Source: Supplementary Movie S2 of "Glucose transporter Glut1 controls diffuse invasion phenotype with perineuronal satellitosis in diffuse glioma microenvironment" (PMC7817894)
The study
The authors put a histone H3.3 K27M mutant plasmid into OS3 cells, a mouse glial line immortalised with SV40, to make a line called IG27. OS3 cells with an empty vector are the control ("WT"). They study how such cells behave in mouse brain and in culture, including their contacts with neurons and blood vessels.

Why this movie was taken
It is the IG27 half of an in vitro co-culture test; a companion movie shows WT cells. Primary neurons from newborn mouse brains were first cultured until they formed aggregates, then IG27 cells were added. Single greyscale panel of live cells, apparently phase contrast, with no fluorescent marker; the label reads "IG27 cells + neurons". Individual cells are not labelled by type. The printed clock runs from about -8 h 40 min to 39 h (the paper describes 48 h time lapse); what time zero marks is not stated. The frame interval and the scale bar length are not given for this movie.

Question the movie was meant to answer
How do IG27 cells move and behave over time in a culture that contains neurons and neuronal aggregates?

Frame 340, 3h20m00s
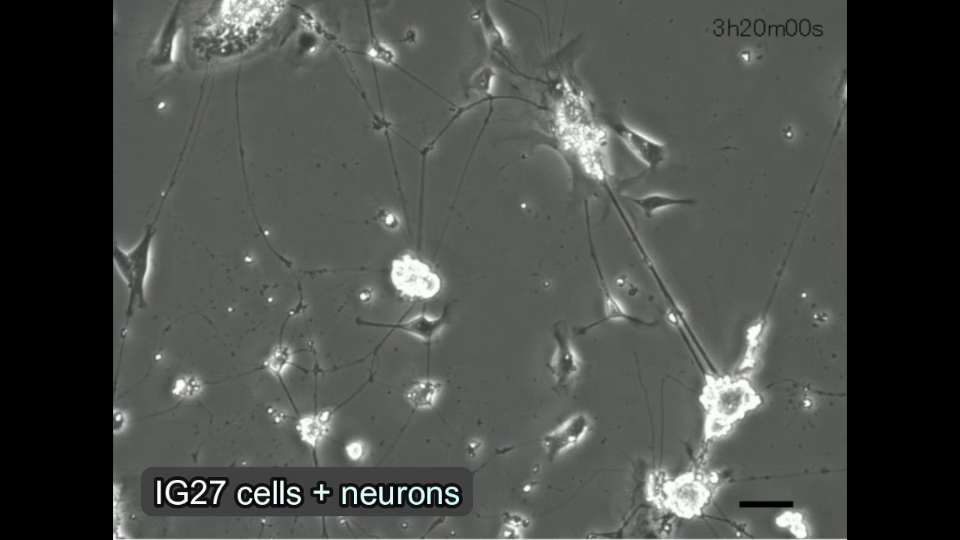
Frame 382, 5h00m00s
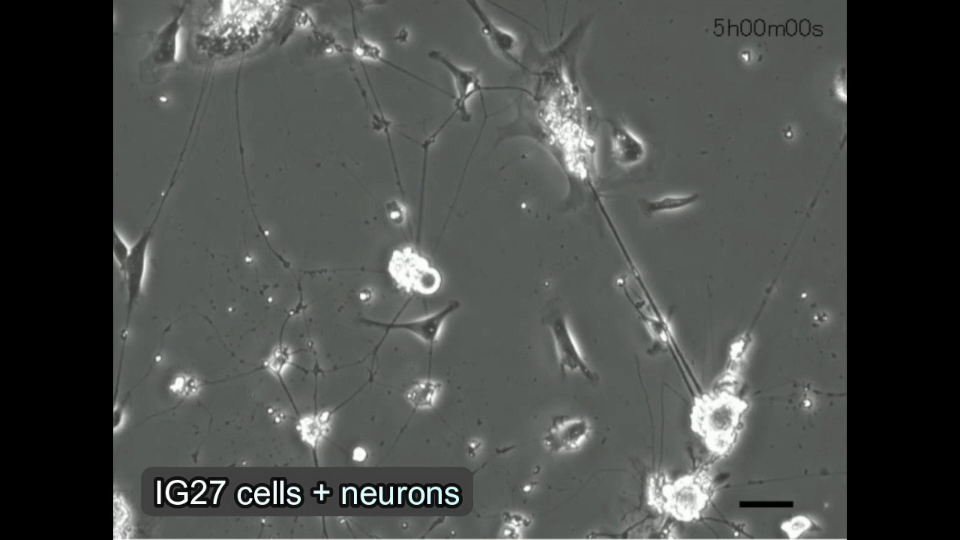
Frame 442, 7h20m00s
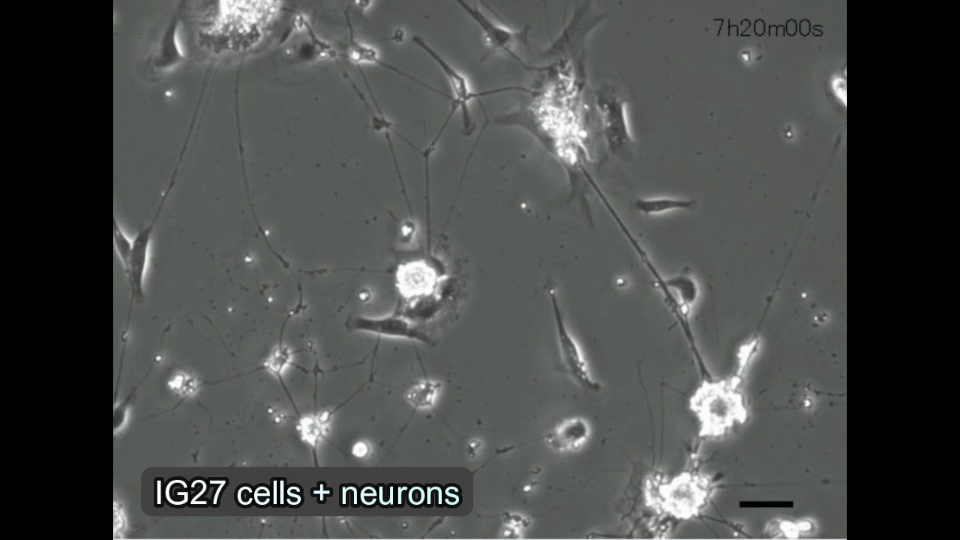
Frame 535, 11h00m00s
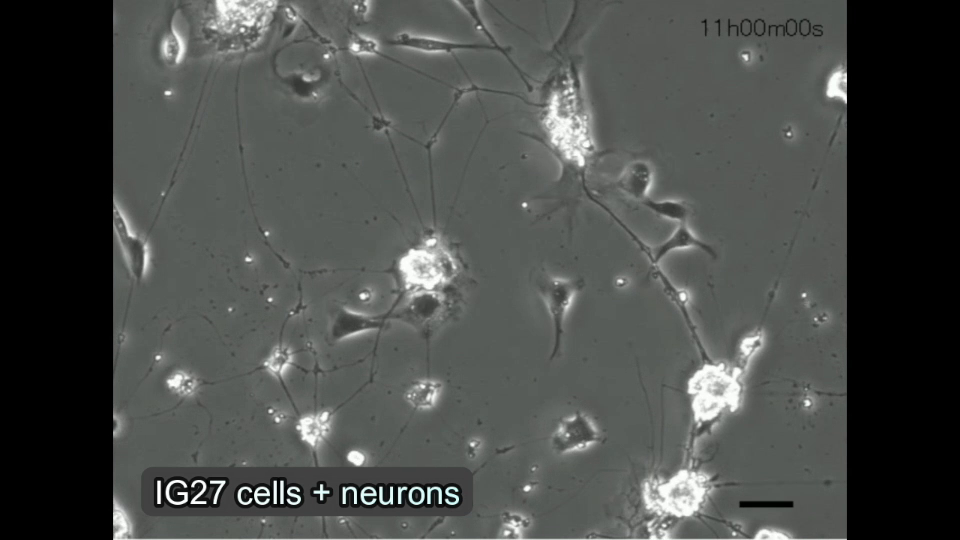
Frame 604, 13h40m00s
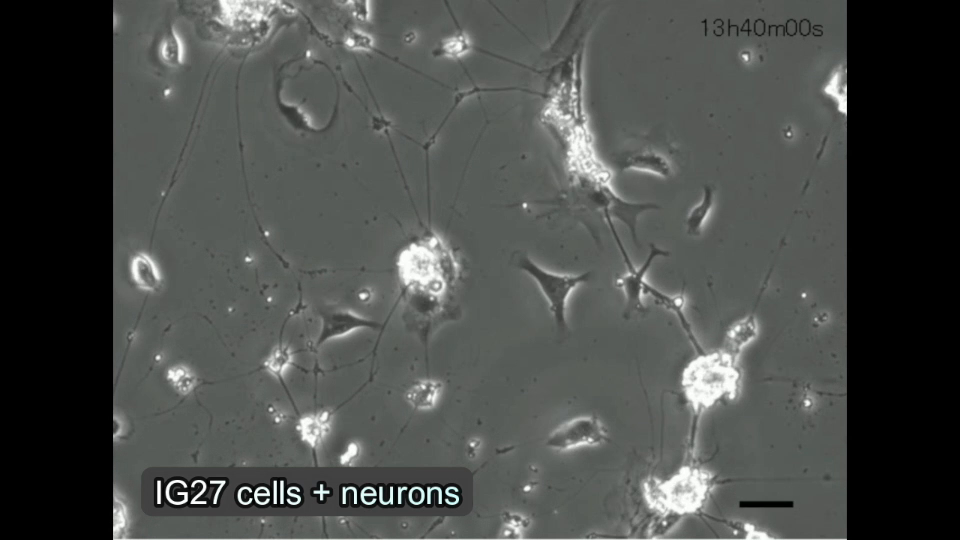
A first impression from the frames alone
Flat cells at the central aggregate seem to be absorbed into the cluster rather than leaving it. After the probable division (round at 3h20-5h, two dark bodies by 5h40), flat material spreads beside the cluster up to about 18h40. It contracts into bright lobes at 20h-22h40, and from about 28h only small dark bits show. By 30h40-39h the aggregate is a compact bright mass without a clear flat border, and looks somewhat larger than at the start. No cell is seen crawling out in the sampled frames. Incorporation would be a form of accumulation and would correct the summary's wording that flat cells simply persisted there; death in place would look similar.

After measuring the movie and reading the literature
Flat cells collapse beside a neuron cluster
Two of two flat cells resting against one ball of neurons never crawled away; each suddenly shrank into a bright, grape-like lump on the ball's side, and without stains the movie cannot say whether they died there or joined the ball alive.

What is missing comes first. Telling death from absorption needs a death dye, labelled nuclei and confocal depth, and telling IG27 from primary glia needs a marker. The movie has none of these, so cause and identity are untested.

What is seen is clear. At one aggregate, 2 of 2 flat bodies collapse and neither is seen to leave. A flat cell already lies on the right flank before 0 h. It rounds at frame 340 and two dark bodies appear by frame 400. One moves up against the flank, the other spreads below. The lower one collapses between frames 748 and 754, leaving dark specks on the dish. The other collapses between frames 829 and 835 into bright vesicles with one bleb outside. I viewed every 20 min from 736 to 940, and more coarsely later. A debris patch stays within 1.5 px. The claim that the aggregate ends larger is not secure: -2 to +15%, depending on threshold.

Death in place is my leading reading, at about 50%. The lump stays visible as vesicles and a knob to the end. Its activity falls from 0.12 to about 0.01, below the aggregate core at 0.017 and above debris. Neither body re-spreads in 16-20 h. In Movie S4 a similar mass stays as a separate lump outside an aggregate.

Several results go against it. Cell 5 was round and blebby and recovered. Cell 1 recovered once and probably twice. Cell 3 stayed compact for roughly 12 h. Fine processes extend from the lump after collapse, bright area rises at each collapse, and the core is itself quiet. Published neuronal lines also recover from blebbing. Living incorporation (about 25%) and living surface rounding (about 20%) therefore stay open.

The WT movie shows one similar event, so nothing here can be tied to the mutation. In S4 several flat cells stayed spread at the aggregate, so collapse is not the general fate either.

The nearest paper is the source itself, which says IG27 cells attach to and grow around aggregates. Figure 2 tracks five other cells. I could read the legend of Supplementary Figure S5 but not its image. What is left as new is small: at this one aggregate the two attached bodies did not simply persist as flat cells.

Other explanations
1. Living incorporation (the reader's reading), about 25%. For: no exit; one body climbed the flank for hours; bright area rises at both collapses; fine processes later, and a dark process on the far edge. Against: the added part stays distinct and vesicular and becomes nearly still; the far-edge process predates the collapses.
2. Living but rounded on the surface, not entering, about 20%. For: rounded cells here recover and blebbing can be reversed in other lines. Against: no re-spreading by the end, 16-20 h.
3. Hidden exit or imaging artefact, about 5%. For: coarser viewing after frame 940 and a slow loss of sharpness. Against: both collapses lie in the densely viewed part; static debris fixed.
Identity rival, cutting across all: primary glia instead of IG27. Undecided; the cells are not among the authors' tracked five, and a similar event occurs in the WT co-culture.

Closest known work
Nearest, PMC7817894 (source, opened by passages): same cultures, attachment and growth around aggregates; differs in not describing, in what I read, collapse of attached cells.
PMC8129100 (opened by passages): neuron-astrocyte 3D cultures contract and sort, with astrocyte sheaths; same in a compacting mixed clump, differs in no tumour cells and, in the passages, no vesicular collapse.
PMC10329692 (opened by passages): shrinkage and blebbing, reversible in neuronal lines after stress removal; same look, other cells.
PMC7763100 (opened by passages): review of satellitosis; no entry into aggregates in those passages.
PMC11070088 (not opened, abstract opening only): DIPG spheroids infiltrating neural organoids.
Left as new: only this description, 2 bodies at 1 aggregate, cause untested.

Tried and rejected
Whole-field drift tracking failed across the opening fade-in; replaced with a static patch. Several comparison boxes in a check were misplaced and unused; corrected in a check. Aggregate growth rejected as evidence because it depends on threshold and start window. The late rise in lump activity rejected as biology because debris rises too. The earlier 65% for death was lowered to 50% because roundings followed elsewhere recovered, divided, or stayed round, none clearly dying. Searches 26, 27, 28, 33, 34, 35 gave no title or opening describing this event.

